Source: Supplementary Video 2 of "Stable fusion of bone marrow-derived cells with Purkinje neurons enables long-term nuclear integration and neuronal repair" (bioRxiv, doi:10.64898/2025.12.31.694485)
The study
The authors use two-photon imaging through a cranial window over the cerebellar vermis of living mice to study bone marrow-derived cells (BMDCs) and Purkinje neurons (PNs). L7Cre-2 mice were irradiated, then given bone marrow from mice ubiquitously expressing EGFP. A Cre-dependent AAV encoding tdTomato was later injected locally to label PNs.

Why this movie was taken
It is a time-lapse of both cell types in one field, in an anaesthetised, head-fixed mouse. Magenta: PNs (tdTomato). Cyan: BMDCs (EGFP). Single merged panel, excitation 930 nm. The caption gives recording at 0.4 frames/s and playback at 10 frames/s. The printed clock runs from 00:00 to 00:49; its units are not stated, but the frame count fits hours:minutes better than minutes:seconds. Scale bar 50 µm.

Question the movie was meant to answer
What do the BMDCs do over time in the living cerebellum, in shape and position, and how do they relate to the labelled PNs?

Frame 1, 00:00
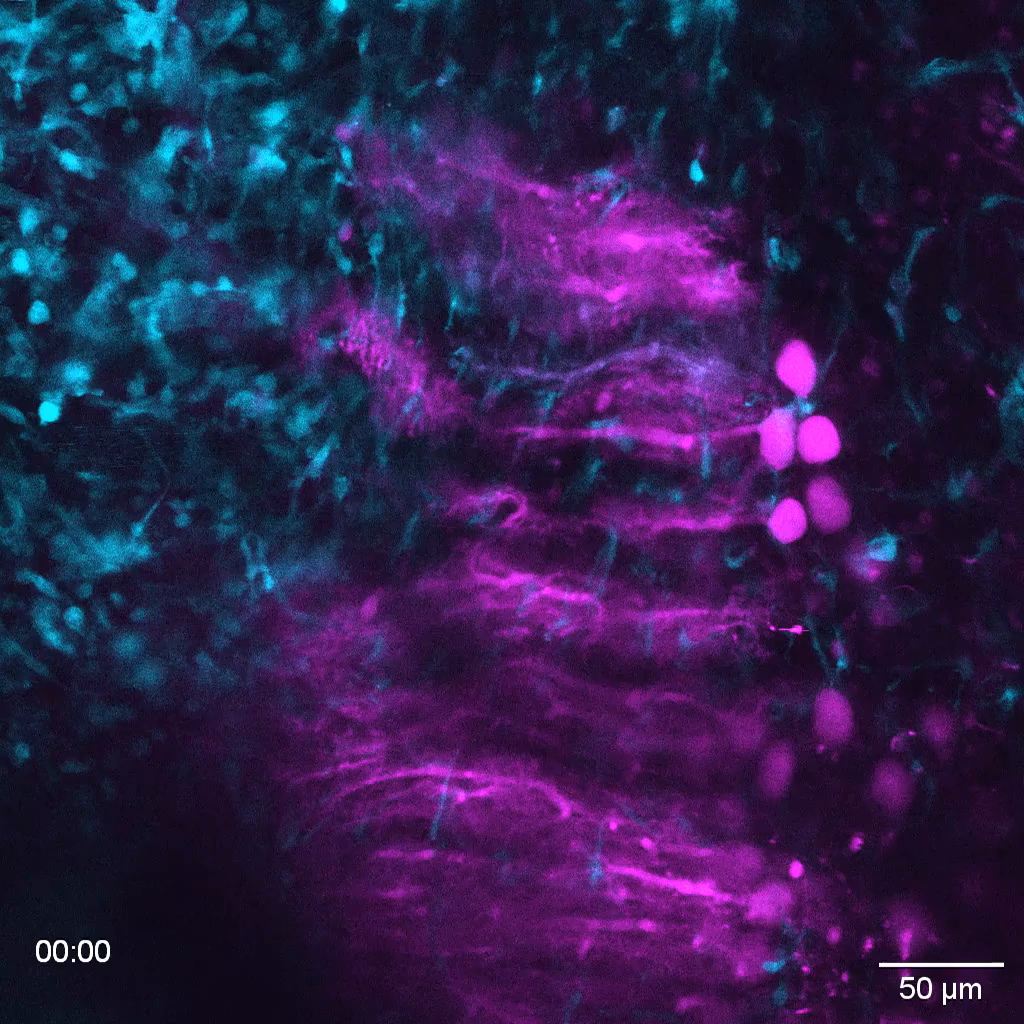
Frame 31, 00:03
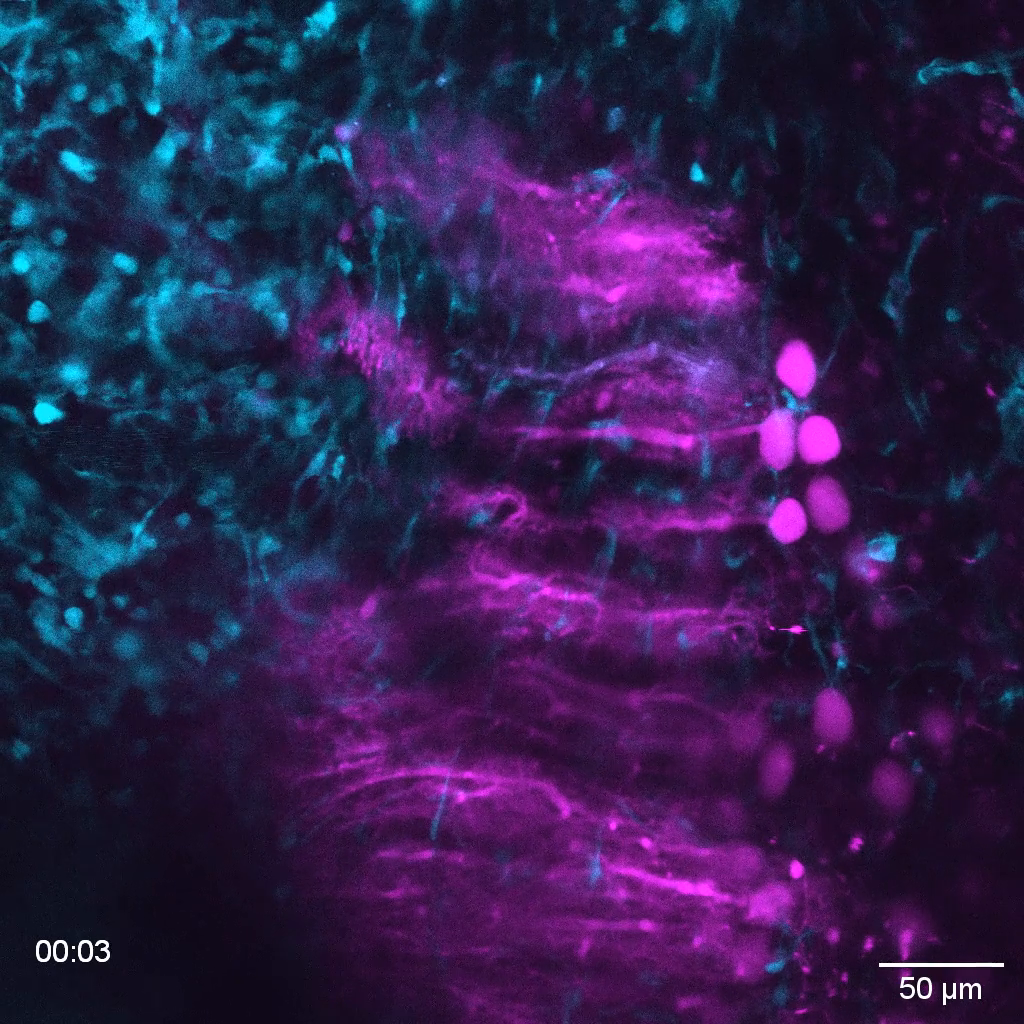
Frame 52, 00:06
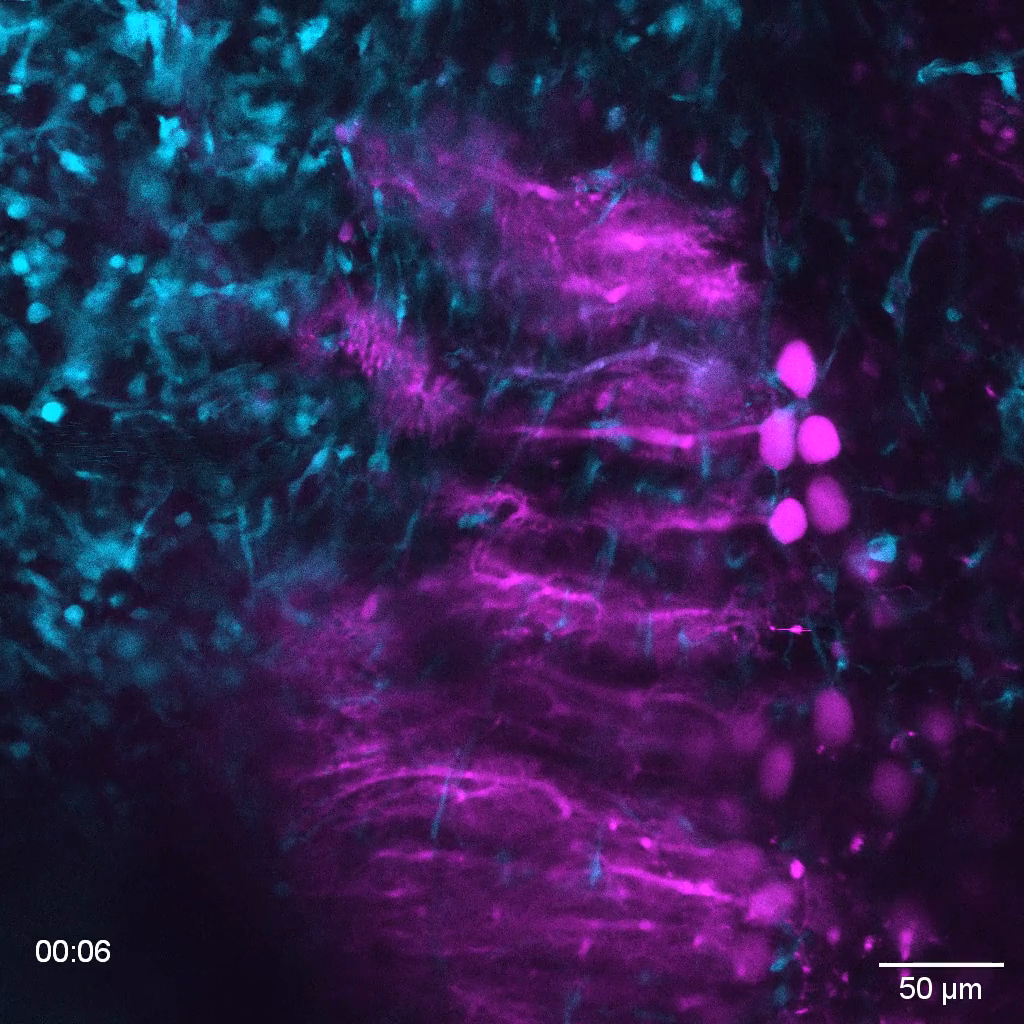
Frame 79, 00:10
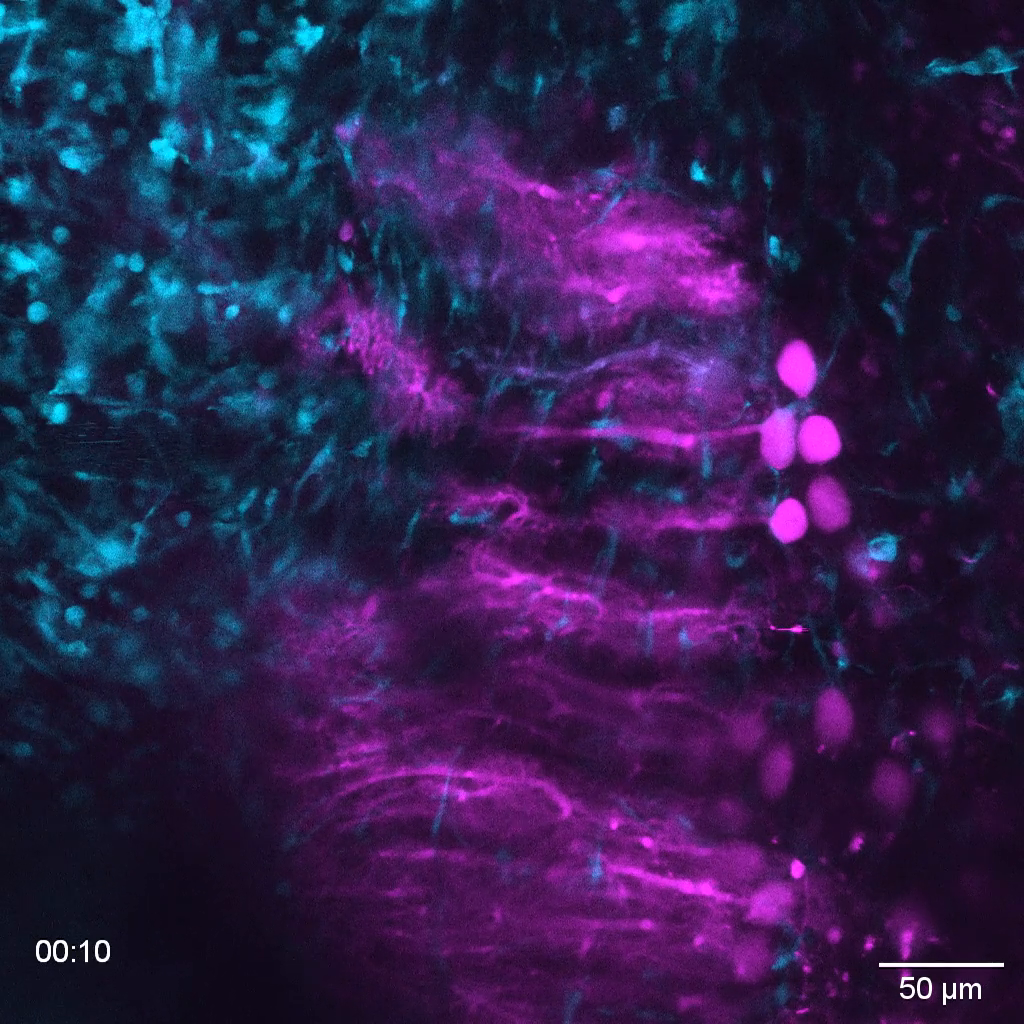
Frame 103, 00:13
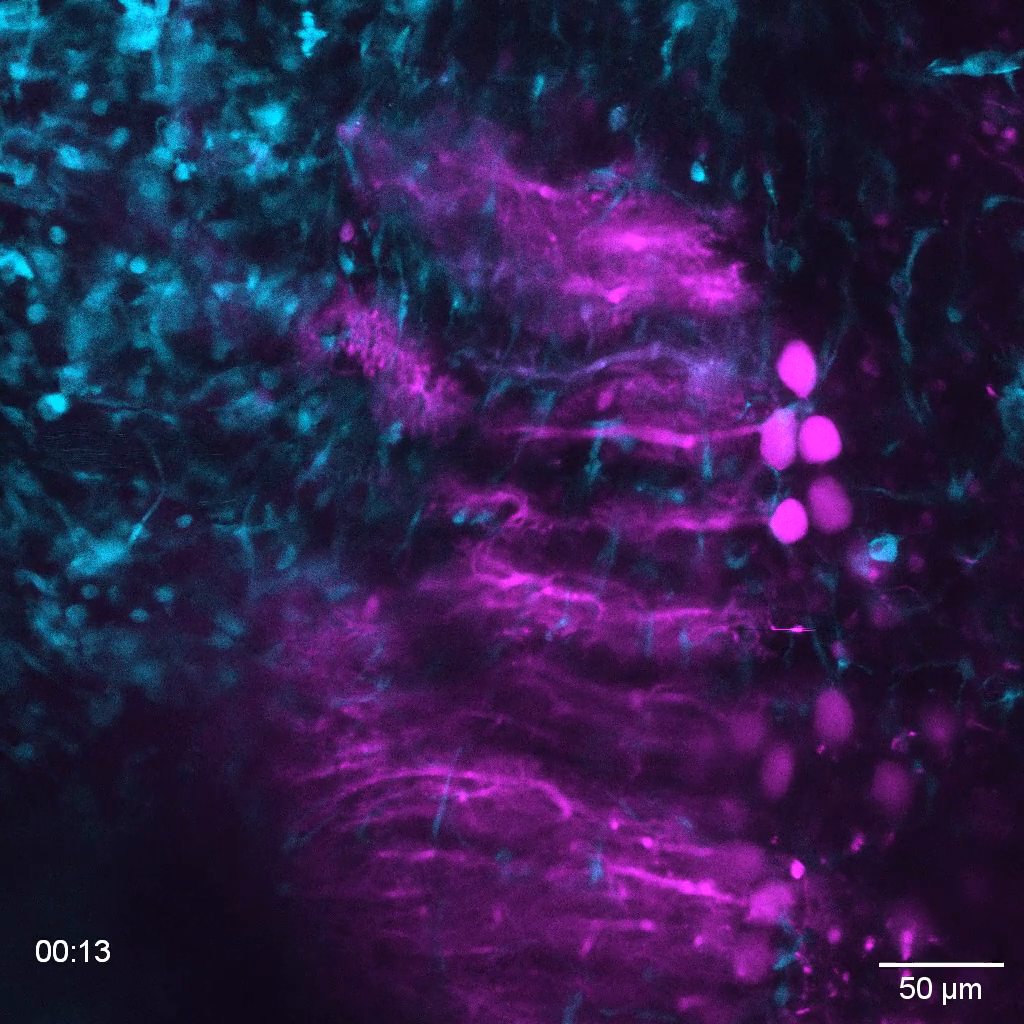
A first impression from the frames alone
A stable Purkinje-like cell carrying both EGFP and tdTomato, with its soma set apart from the soma row. Seen: branch and swelling carry both labels in every sampled frame, keep a neuron-like shape, and keep the EGFP after two visiting BMDC bodies leave. The swelling looks rounder and more distinct late than at the start, and lies roughly 30 µm toward the dendrites from the nearest bright somata. The notes record EGFP rising more steeply with tdTomato here than in other Purkinje cells, which argues against bleed-through. Known: marrow cells can fuse with Purkinje neurons. Inference: this may be a living heterokaryon formed before recording. The displaced soma is unexplained: it could be a different depth in a curved layer, or a truly ectopic cell. The late sharpening could be focus or rising EGFP.

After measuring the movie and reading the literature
A double-labelled Purkinje-like cell beside the soma cluster
One branched, neuron-shaped object in this movie carries both the bone-marrow label and the Purkinje label for 49 minutes, which is most simply an already-fused Purkinje neuron of the kind the paper reports, although fusion was not tested and its offset from the other cell bodies is unexplained.

Untested first: no z-stack, nuclear count, donor-chromosome test, tdTomato-only control or raw channels exist for this cell, so fusion is inferred. One test also went against it: in Video 3, apparently the same field at twice the zoom, 0 of 66 EGFP ridges are double-labelled, the object's place reaching only 0.31-0.37.

What is seen is one object in one field. An arched, dendrite-like branch and a soma-sized hazy body carry both labels in 125 of 125 distinct images, with under 1 µm of lateral drift. Free of offset, EGFP rises with tdTomato at 0.45-0.58 on the branch and 0.63-0.70 on the body, against 0.20-0.22 on two other dendrites. The body ranks first of 29 tdTomato-bright objects, 0.80 against 0.32. Across the field 10 of 287 EGFP ridges share a red ridge; 6 of the 9 I can place lie on this object, 3 on nearby dendrites. The same test accepts the known fused soma in Video 4 in 3 of 3 planes, but also 4 of 43 ridges in Video 1, so it is supportive, not decisive. A marrow-derived body visits around frames 130-163; the ratio peaks and returns to near its start, so the label is not the visitor's.

The best reading is a Purkinje neuron already carrying donor EGFP by fusion, about 72%. A marrow-derived process tightly lining an unfused dendrite is the main rival, about 18%. Transfer without fusion, known for Cre mRNA, cannot be separated.

Late in the movie the swelling brightens in both labels (R 1.06, G 1.15) while 5 of 5 somata fade. Slow focus drift is the simplest cause; edges do not sharpen consistently, and a slight EGFP rise is not excluded.

The swelling lies 34.5 µm from the nearest soma. The soma row shifts sideways with depth in Video 4, about 43 µm over the first 120 µm, but that gradient would require more depth than a visible haze allows. A flatter local layer, an oblique trunk or a displaced soma remain open; nothing here shows ectopia.

The paper's main result is fused, double-labelled Purkinje neurons, and this one is visible, unremarked, in Figure 1C ix-xvi. Figure 3A vi-x shows another set toward the dendrites. The nearest other opened paper proves such cells in fixed tissue with sex chromosomes. What is left is one extra example and a mismatch between Videos 2 and 3 that depths and session dates would settle.

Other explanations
1. EGFP+ microglia-like process wrapping an unfused PN dendrite, about 0.18. For: envelopment is seen in Video 3, and there the arch is mostly EGFP. Against: in Video 2 ridge positions in the two channels agree within 0-3 px and shape holds for 49 min. A process closely lining a dendrite below the optical resolution in depth would look the same.
2. EGFP acquired by RNA, protein or vesicle transfer without fusion, about 0.07. Cre mRNA transfer to PNs is known (PMC4043485); authors argue against transfer. Not separable here.
3. Bleed-through or colour mixing, about 0.03. Brighter PNs have lower G/R, but no tdTomato-only control exists.
4. Fusion during the movie: not supported, label present in the first image.
5. Ectopic PN: compatible, not shown.

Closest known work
Nearest: the source preprint 10.64898/2025.12.31.694485 (opened). Same phenomenon and same field (Fig. 1C); it does not point to this cell. What is left as new: only one more example, and the unexplained offset and Video 2/3 mismatch.
PMC5954067 (opened, passages): EGFP+ binucleate PNs after marrow transplant, normal morphology, EGFP in soma, dendrites and axon, sex-chromosome proof; fixed tissue and ex vivo recording in EAE, not live time-lapse.
PMC4043485 (opened, passages): Cre mRNA transfer from blood cells to PNs without fusion; a rival mechanism.
PMC4514791 (opened, passages): marrow-neuron fusion in EAE; fixed tissue.
Not opened, abstracts only: PMC4201757 (review of fusion), PMC10198441 (live cerebellar microglia), PMC3717479 (ectopic PNs in scrambler mutants). My 7 searches found no paper on displaced fused PNs.

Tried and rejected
Bleed-through as the whole explanation: unlikely by slopes and ranking, though uncalibrated. Threefold repeated frames: found and handled. Lateral drift: negligible. Persistence correlation did not separate arbor (0.66-0.96) from BMDC windows (up to 0.93), so it is not used. Automatic double-label count: works on the known fused soma in Video 4, but 4 of 43 ridges pass in Video 1 and 0 of 66 in Video 3, so it supports rather than decides. Registration of Videos 2 and 3: red match 0.64 against second-best 0.47; E 0.345 against 0.22; same origin and scale in both; but a Video 1 control reached E 0.373 (red at most 0.42), so the E score alone is worthless and identity rests on red, agreement of origin and soma overlay. The V3 'swelling' loses tdTomato as the dendrite under it does, so its red is partly that dendrite's. Depth as full explanation of the offset: not proved.

